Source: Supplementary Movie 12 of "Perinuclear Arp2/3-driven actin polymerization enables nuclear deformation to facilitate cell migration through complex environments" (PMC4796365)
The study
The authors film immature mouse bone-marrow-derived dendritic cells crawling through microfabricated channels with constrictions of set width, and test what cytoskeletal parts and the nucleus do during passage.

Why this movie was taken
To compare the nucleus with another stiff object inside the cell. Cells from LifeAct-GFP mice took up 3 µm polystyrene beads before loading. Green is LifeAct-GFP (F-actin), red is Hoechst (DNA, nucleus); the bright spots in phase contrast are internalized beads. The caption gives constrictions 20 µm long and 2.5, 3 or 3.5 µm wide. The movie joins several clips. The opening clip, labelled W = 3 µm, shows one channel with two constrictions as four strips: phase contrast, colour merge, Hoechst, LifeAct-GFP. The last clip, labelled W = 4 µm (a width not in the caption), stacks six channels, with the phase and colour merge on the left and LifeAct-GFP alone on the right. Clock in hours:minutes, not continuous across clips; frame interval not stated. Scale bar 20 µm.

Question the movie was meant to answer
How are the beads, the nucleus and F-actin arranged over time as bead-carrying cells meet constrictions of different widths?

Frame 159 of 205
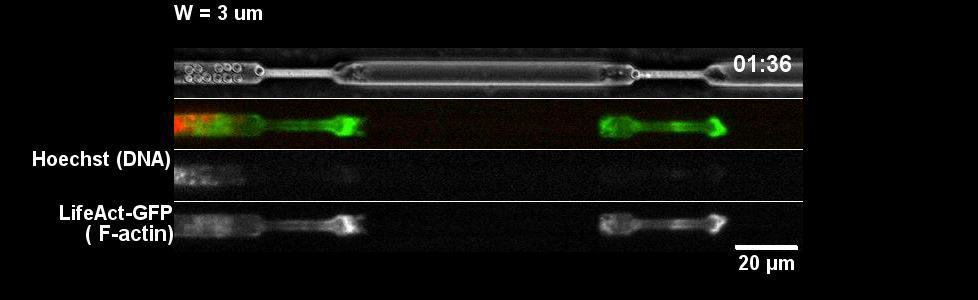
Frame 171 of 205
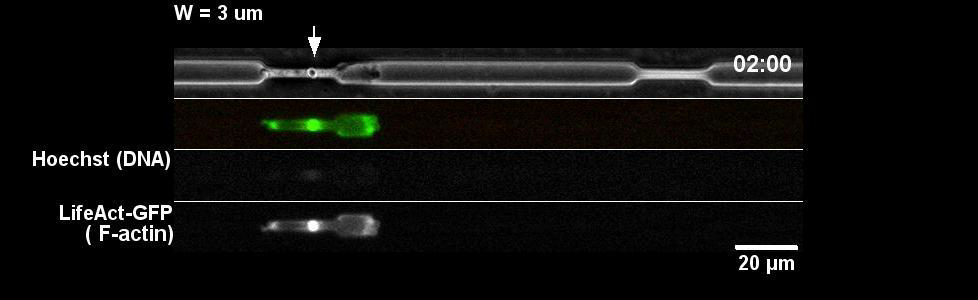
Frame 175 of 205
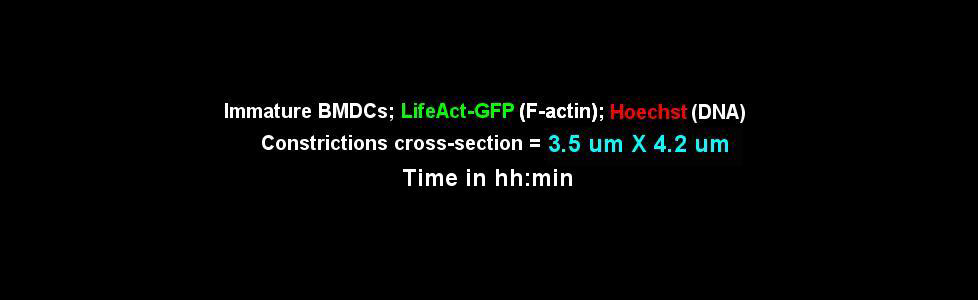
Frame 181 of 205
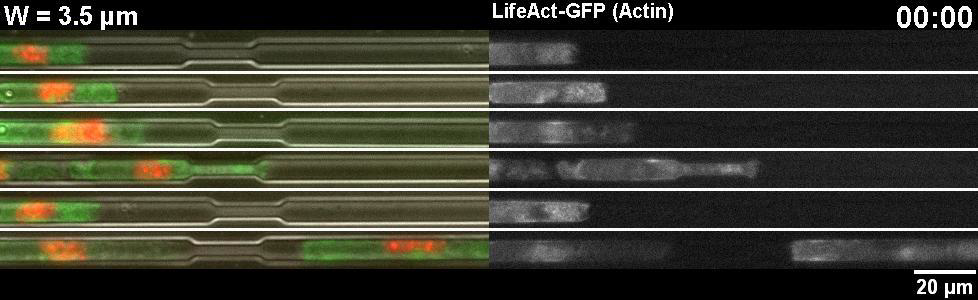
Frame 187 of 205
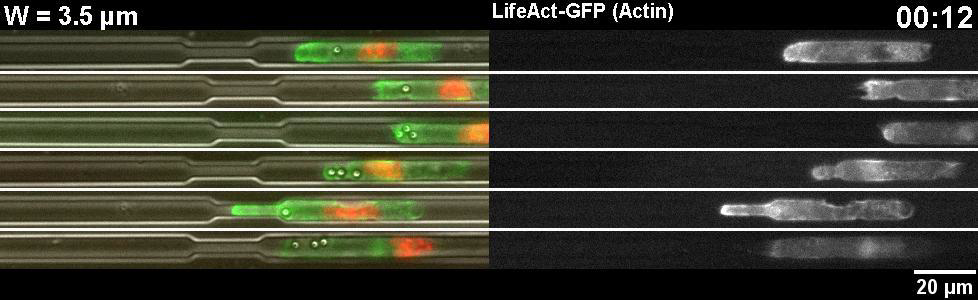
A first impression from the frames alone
The F-actin focus at a wedged bead appears minutes after wedging and coincides with a new front. Frames show: the bead is lodged with only modest LifeAct-GFP at 01:46 (164), an intense focus is present at 01:52 (167), it persists to 02:02 (172), and by my earlier note it then spreads along the gap. The bead barely moves. The rise coincides with the fragment spreading past the bead. Inference: neither bead contact nor wedging is enough at once. Load or cortical flow past an anchor may trigger assembly or compaction, so this may be a general mechanical response that does not need nuclear envelope links.

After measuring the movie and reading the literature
Actin gathers late around one trapped bead
In one nucleus-free piece of an immune cell, actin gathered around a bead stuck in a narrow gap only about five minutes after the bead stopped, as the piece turned round; in ten intact cells of the same movie the gathering came sooner or not at all, and the paper already reports that stuck beads attract actin.

Against the wider claim first: new protrusion past a bead is not the general trigger of its actin focus, and the delay is not a rule. In 10 intact cells of Movie 12 scored with one criterion, the focus came within one frame (2 min) in 5, after two frames in 3 and never in 2. In 5 of 5 positive cells whose ends I measured, the cell already reached well beyond the gap before the focus formed.

The observation itself stands, in one fragment. A torn-off piece with no stained nucleus carries a 3 µm bead back into the first gap. The bead is fixed from 01:46 and for three frames shows no clear enrichment (0.9-1.45 times the fragment median). At 01:52 the ratio is 2.8 and it stays at 2.2-3.5 to the end. Total and median signal are steady, so display or bleaching does not explain it. The lag from gap entry, four frames, is the longest of 11 events.

What coincides is reversal of the whole fragment: its left part empties, its right part fills and the bead window gains from 10% to 24-29% of signal. A bead-free band in the gap vanishes in the same frame. Flow of existing actin onto a fixed obstacle is therefore a serious rival to new assembly. Simple filling is a poor sole cause, since the bead ends 2.7-4.9 times brighter than the gap around it. Cause is untested: there is no volume marker, FRAP or inhibitor with beads.

The best intact-cell parallel (clip B row 3) is imperfect. Its bead enters without a focus (0.92, 0.89), crosses threshold at 83 just after jumping forward, and peaks from 84 as it is carried back. So reversal did not strictly precede onset. A bead held at a gap mouth (row 5) also showed modest, fluctuating actin, and some later beads stayed dim. These speak for a variable response more than for one trigger.

The paper already claims that confined rigid beads attract actin without nucleus-specific parts, plots a prompt jump and later climb at a held bead in Fig. 6d, and argues against shear. PMC12307229, passages opened, reports compression-induced actin in enucleated dendritic cells. I found no mention of the fragment or the lag in the text and supplement passages read. What is left as new is one bead-carrying nucleus-free fragment and uneven onset: a small addition to a known response, sampled every 2 min.

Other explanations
1. Transport or compaction: existing rear cortex or the bead-free gap band flows to the bead and jams; about 0.25 as sole cause. For: total conserved, rear share falls as bead share rises, gap band goes when the focus appears. Against: focus outlasts the transit (rear nearly empty by 169, focus still present at 174). LifeAct total cannot separate it from assembly.
2. Coverage or volume: before the rise the bead lies at the thin trailing tip; about 0.1 as sole cause. For: 8-13 px of fragment beyond it. Against: once covered, the gap elsewhere is 27-52 and the bead 121-196; clip B row 3 was fully covered yet showed 0.92, 0.89 at frames 81-82.
3. Optical or display artefact: under 0.05. Same bead, place and fragment median before and after; beads abandoned by cells are nearly dark.
4. A fixed delay after wedging: against it, 5 of 10 intact cells within one frame.
5. Trigger by bead arrest or reversal: weakened. In clip B row 3 the ratio crossed 2 (2.03 and 2.43) at frame 83, while the bead had just jumped forward (x=75 to 100); it reached 4.5 at 84 as the bead began moving back. The criterion was thus met one frame before reversal, although a pre-existing actin band overlies the bead at 83.

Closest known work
PMC4796365 (source; text and Fig. 6 opened): same cells, beads, gap, focus and same conclusion that nuclear links are dispensable; prompt onset in 6d. Differs: no nucleus-free fragment, no analysis of onset lag or reversal.
PMC12307229 (passages opened): nearest other paper. Compression-induced central actin pool in dendritic cells, DOCK8 studied, shown also in enucleated cells under agarose, and intense actin in constrictions. Differs: no rigid internal bead, no lag.
PMC12889812 and PMC8719638: abstract openings only, not opened; confinement- or topology-induced WASP actin in neutrophils.
Left as new: one bead-carrying nucleus-free fragment, and the unequal onset times.

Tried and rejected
Duplicate frames, rescaling, bleaching, bead optics. The still bead at frames 140-144 as an off/on control (142, then 19, 10, 10, then 108): rejected because the strand had withdrawn and thinned (gap median 7-24). The fragment's second-gap visit (frames 154-159): bead stays at the gap mouth in the images, so not a held-in-gap event. Clip B rows 2 and 5 excluded: row 5 bead sat at the mouth for about 20 frames with ratios 0.9-2.6, crossing the criterion at frames 77-80 and 84, so mouth-held beads can show modest actin, against a strict need for entry. Row 2 beads clustered at the mouth. Later beads do not always light up: clip B row 4 frames 84-87 gave 1.1-2.1. Clip A replays early footage after some cells exit; replays not counted. First Movie 13 sheet read the merge panel; redone. Movie 13 row 5 was measured as maximum gap signal, not at a tracked bead, so it is not used as a repeat.

